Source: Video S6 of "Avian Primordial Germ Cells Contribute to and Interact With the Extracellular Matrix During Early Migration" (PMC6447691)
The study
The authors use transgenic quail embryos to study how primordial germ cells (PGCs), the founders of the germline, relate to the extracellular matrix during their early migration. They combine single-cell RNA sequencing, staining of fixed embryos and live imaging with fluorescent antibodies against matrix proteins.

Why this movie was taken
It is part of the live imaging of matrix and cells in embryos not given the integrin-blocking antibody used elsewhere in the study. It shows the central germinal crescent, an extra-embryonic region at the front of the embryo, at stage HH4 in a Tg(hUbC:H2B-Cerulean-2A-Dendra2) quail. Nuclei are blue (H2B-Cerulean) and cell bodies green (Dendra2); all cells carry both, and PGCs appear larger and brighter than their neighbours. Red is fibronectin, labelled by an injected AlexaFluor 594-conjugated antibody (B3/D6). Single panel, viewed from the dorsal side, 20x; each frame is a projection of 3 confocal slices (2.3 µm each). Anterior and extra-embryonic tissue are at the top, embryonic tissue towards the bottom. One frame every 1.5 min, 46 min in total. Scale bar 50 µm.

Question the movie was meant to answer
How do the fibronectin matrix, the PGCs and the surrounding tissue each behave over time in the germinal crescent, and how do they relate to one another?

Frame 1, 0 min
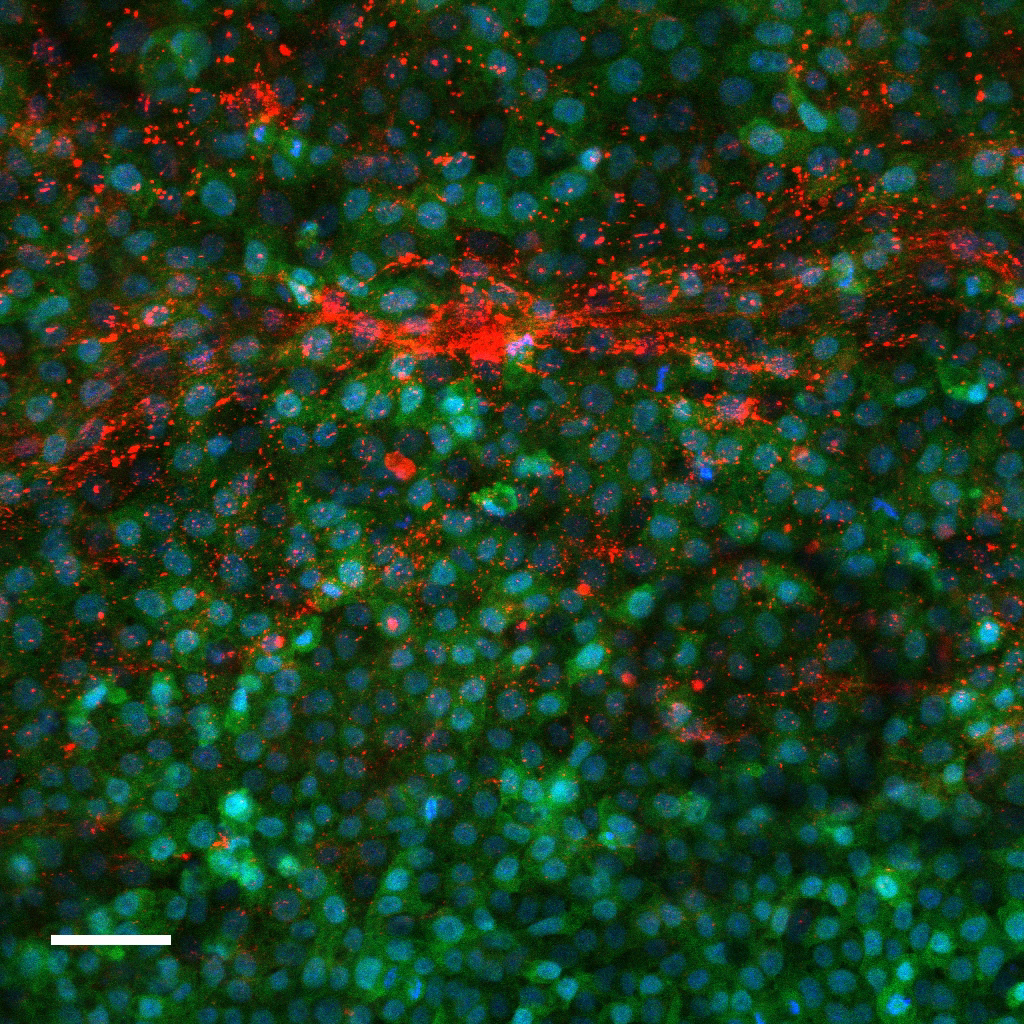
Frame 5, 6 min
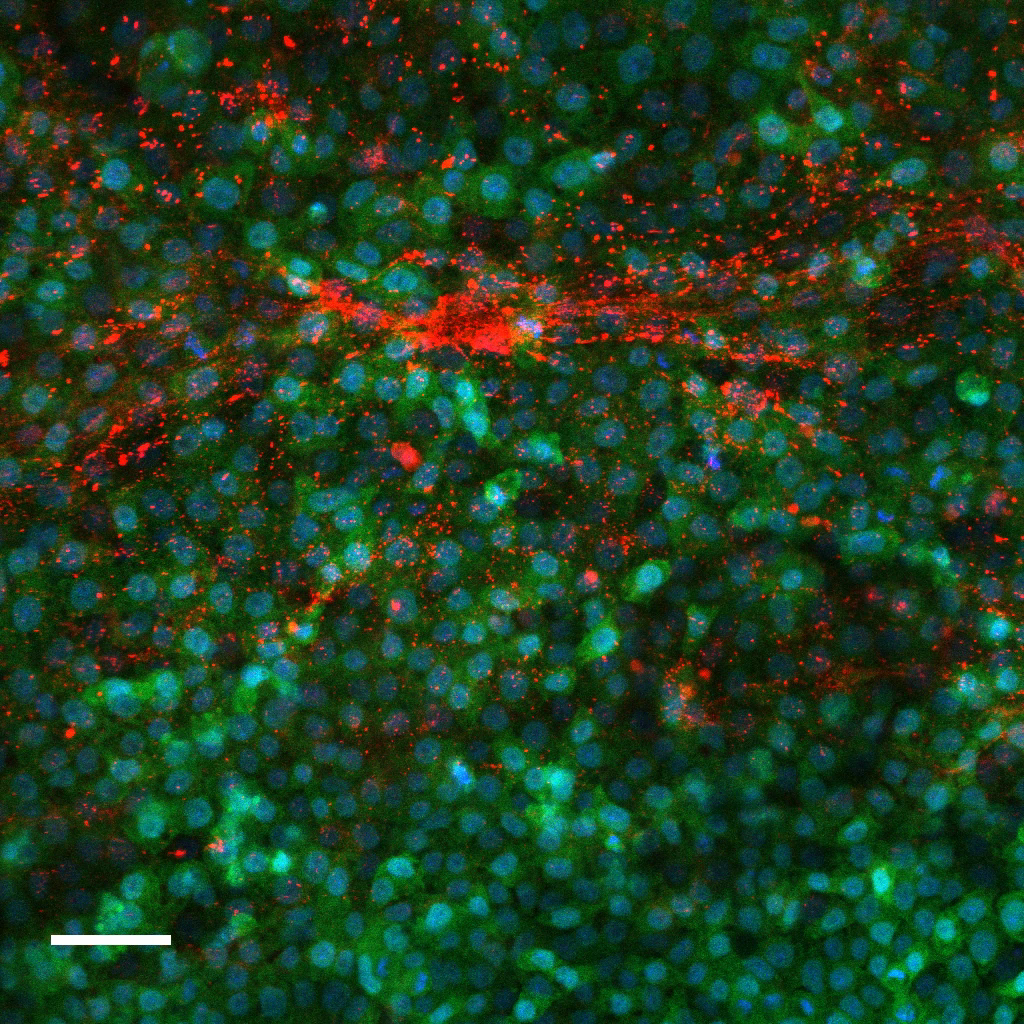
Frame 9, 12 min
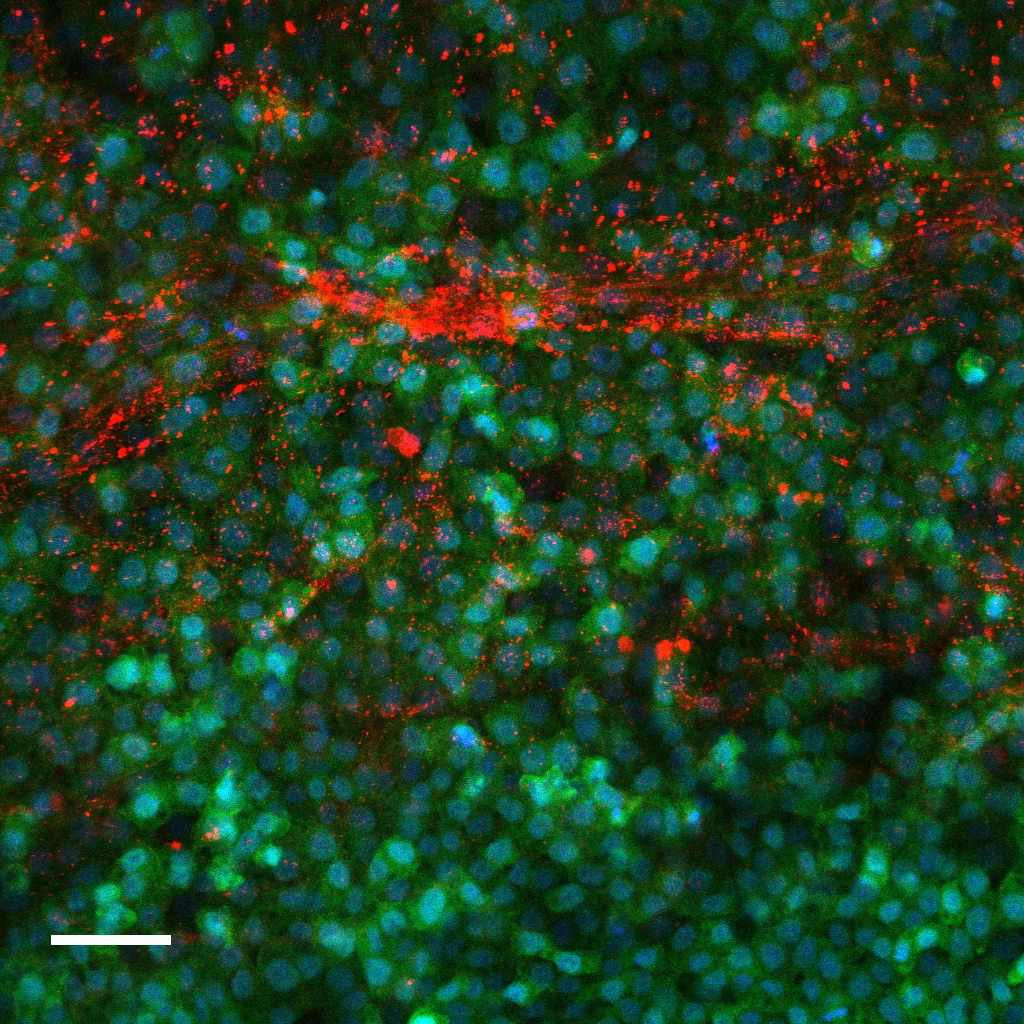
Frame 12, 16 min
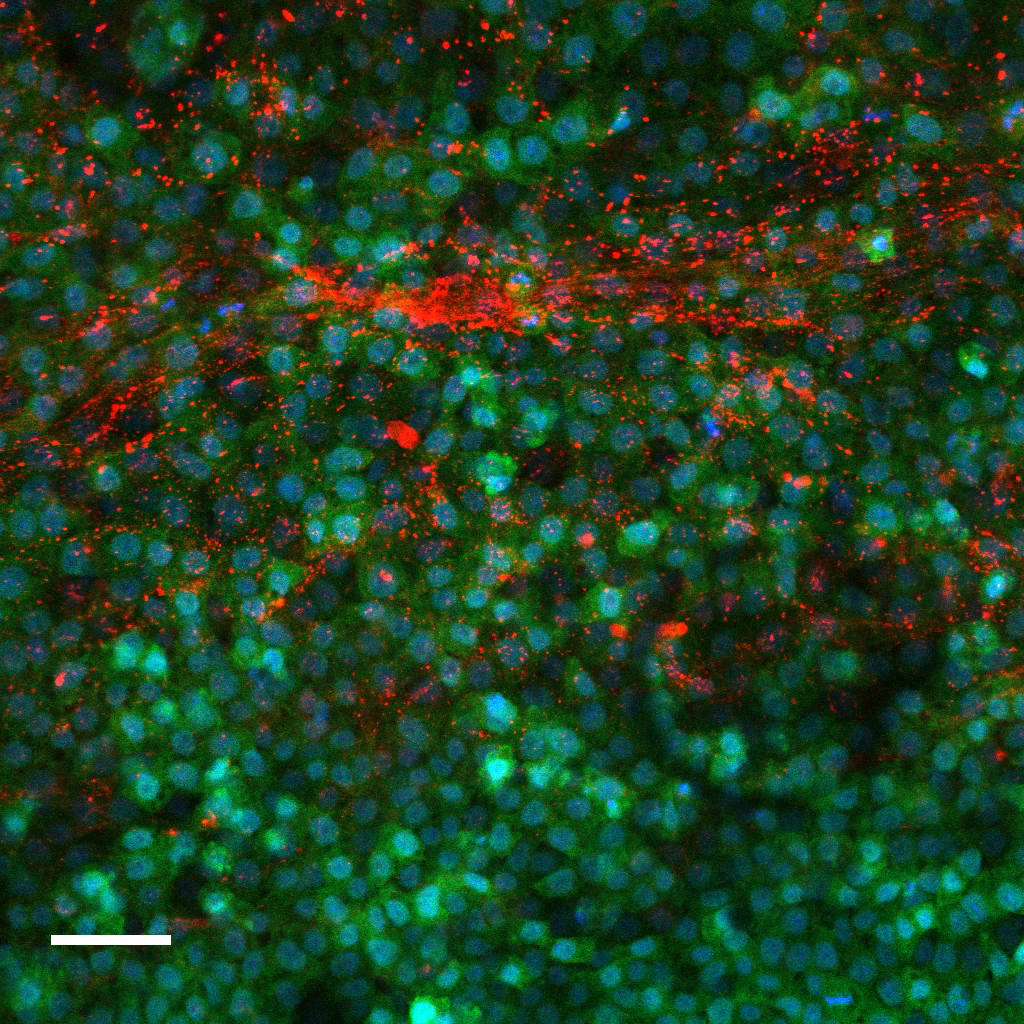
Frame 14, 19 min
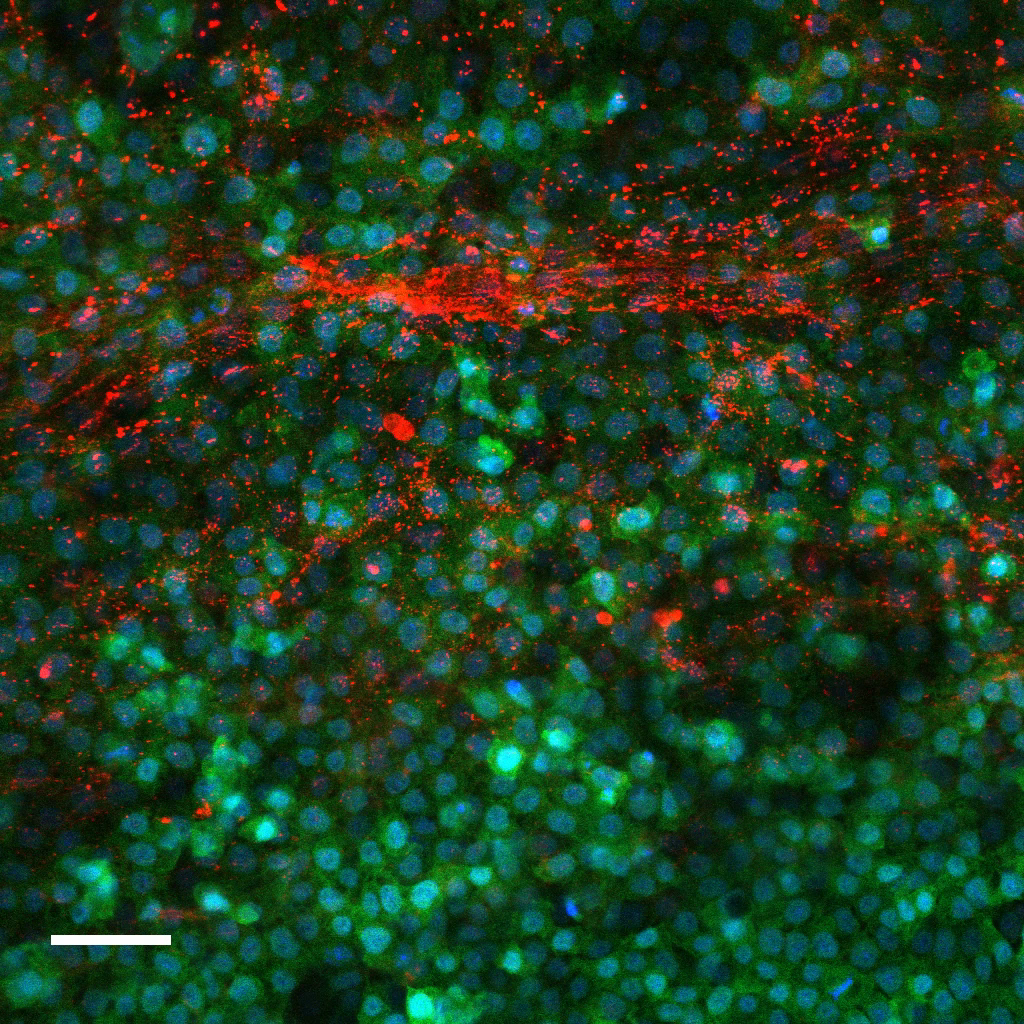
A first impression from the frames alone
Cell-matrix slip varies across the crescent and grows with time. Seen: nuclei cross the band by about 50 µm while its fibrils advance only about 20 µm. Puncta just behind it move about 34 µm, and puncta near the embryo about 40 µm. The band nearly stops after about 30 min, while nuclei keep moving at only a modestly lower pace. Known: in early amniote embryos, much of the apparent cell displacement is shared with the matrix. Inference: aligned fibrils may act as a better-anchored belt, so convection of matrix with tissue depends on fibrillar state or depth. A cell's motion relative to tissue and relative to matrix would then give different answers about PGC migration.

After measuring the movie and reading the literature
Cell nuclei slide past the fibronectin matrix
In one film of one quail embryo, the visible cell nuclei moved outward about 2.5 times as far as the fibronectin in and just ahead of the main band, while fibronectin nearer the embryo often kept up with them; why is untested.

What cannot be settled comes first. Each frame flattens three optical slices and has no layer marker, so contact between the measured nuclei and fibronectin is untested. The full pattern was not found in any of five other movies opened. Two, from one embryo, show an 8-12% lag; two HH5 movies show none; the central HH4 laminin movie shows matrix moving faster than nuclei.

Within this movie the mismatch is real. Nuclei advance about 48 µm in 46 min, while fibronectin at and ahead of the band advances 14-21 µm. Kymographs show the differing slopes. Of 1214 anterior fibronectin tracks, 1205 are slower than the median nuclear motion and 1124 lag by more than 0.3 µm/min; 39 of 362 nuclear tracks do. Shift recovery and a comparison of the two cell channels exclude a measurement bias of this size.

Two parts of the first reading fail. Upward slip in the anterior stays at 0.61-0.72 µm/min instead of growing. A modest rise appears in the top velocimetry rows, and sideways slip falls. The band's late halt coincides with a similar slowing of nuclei. Nor is the band special: puncta ahead of it lag as much, and more aligned matrix does not lag more. An anchored fibrillar belt is therefore unsupported.

Position does matter. Behind the band, faster fibronectin spreads from the embryonic side, most clearly at lower right. Two velocity groups fit better in 7 of 9 posterior bins, strongly in 5. A step profile clearly beats a ramp in 6 of 18 strips, while 2 favour the ramp. I therefore hold the two-domain idea loosely; a graded or compressing matrix remains open.

I infer that the imaged nuclei and the slow fibronectin belong to differently moving structures. Sliding over contacted matrix and projection of unconnected layers are about equally likely. The second is the first reader's own refutation case. Few visible nuclei move with the slow matrix, but its cells may lie outside the slab.

The paper describes the mesh in Video S6 as shifting with the tissue. In the passages read and the opened figures (4, 5, 10, 11, 12 and S2), cell and matrix speeds are not compared. Differences between cell and matrix motion are known in kind from mesoderm, as cited in PMC3365023. What is left is a measured instance in one embryo, and a caution: displacement measured against this fibronectin would differ from displacement measured against neighbouring nuclei by about 0.6 µm/min.

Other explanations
1. Aligned fibrils as an anchored belt, about 5%: predicts more lag in aligned or bright fibrils. Alignment and intensity correlate weakly with less lag (rho 0.08 and 0.11), and puncta ahead lag as much. It survives only if the band holds the whole sheet. 
2. Projection of unconnected layers, about 40%: no depth data; FN goes dark at the lower right, suggesting a changing plane. Against, but weak: 39 of 362 anterior nuclear tracks lag by over 0.3 and 11 by over 0.5 µm/min, so few visible nuclei travel with the slow FN; its cells may lie outside the slab. 
3. Smooth graded coupling or matrix compression behind the band, about 35% for the posterior pattern: ramp not clearly beaten in 12 of 18 strips. 
4. Drift, bleed-through or tracking error as the source of anterior slip, under 3%. 
5. Injected antibody clumps or cross-linked matrix, about 10%: no unlabelled or other-label control; fibrils and puncta move alike. 
These overlap and do not sum to 100%.

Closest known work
Nearest opened: PMC6447691, the source; same movie and matrix motion 'with' tissue; left as new is the measured difference between nuclei and FN, its lack of relation to alignment, and faster FN behind the band. 
PMC3365023, opened in passages: fluorescent FN and fibrillin-2 in avian gastrulae; measures matrix texture rather than slip. It cites Zamir et al. 2006, titled as showing both autonomous and convective mesodermal displacement, so cell-matrix difference is known in kind; that paper was not read. 
Zamir and colleagues 2008 on matrix moving with streak cells: memory only, not returned by two searches. 
PMC5061546, not opened (search opening): epithelium and basement membrane sliding in C. elegans; different organism. 
Searches (9) found no report of this in the avian germinal crescent; search coverage is limited to open titles and abstracts.

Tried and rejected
Anterior slip growing with time: no trend in tracked upward slip, with a modest rise in the top velocimetry rows. Alignment controlling slip: rejected. Fast and slow puncta differing in size or brightness: not seen. Fast and slow interleaved: not seen, but this does not separate domains from a gradient. PGC-like bright nuclei moving differently: not seen in medians (101 bright tracks, rough marker). Two nuclear groups: one group favoured in all three zones, though posterior spread is wider. My earlier 'sharp border' was narrowed after the step test. First velocimetry run gave no output and was replaced.

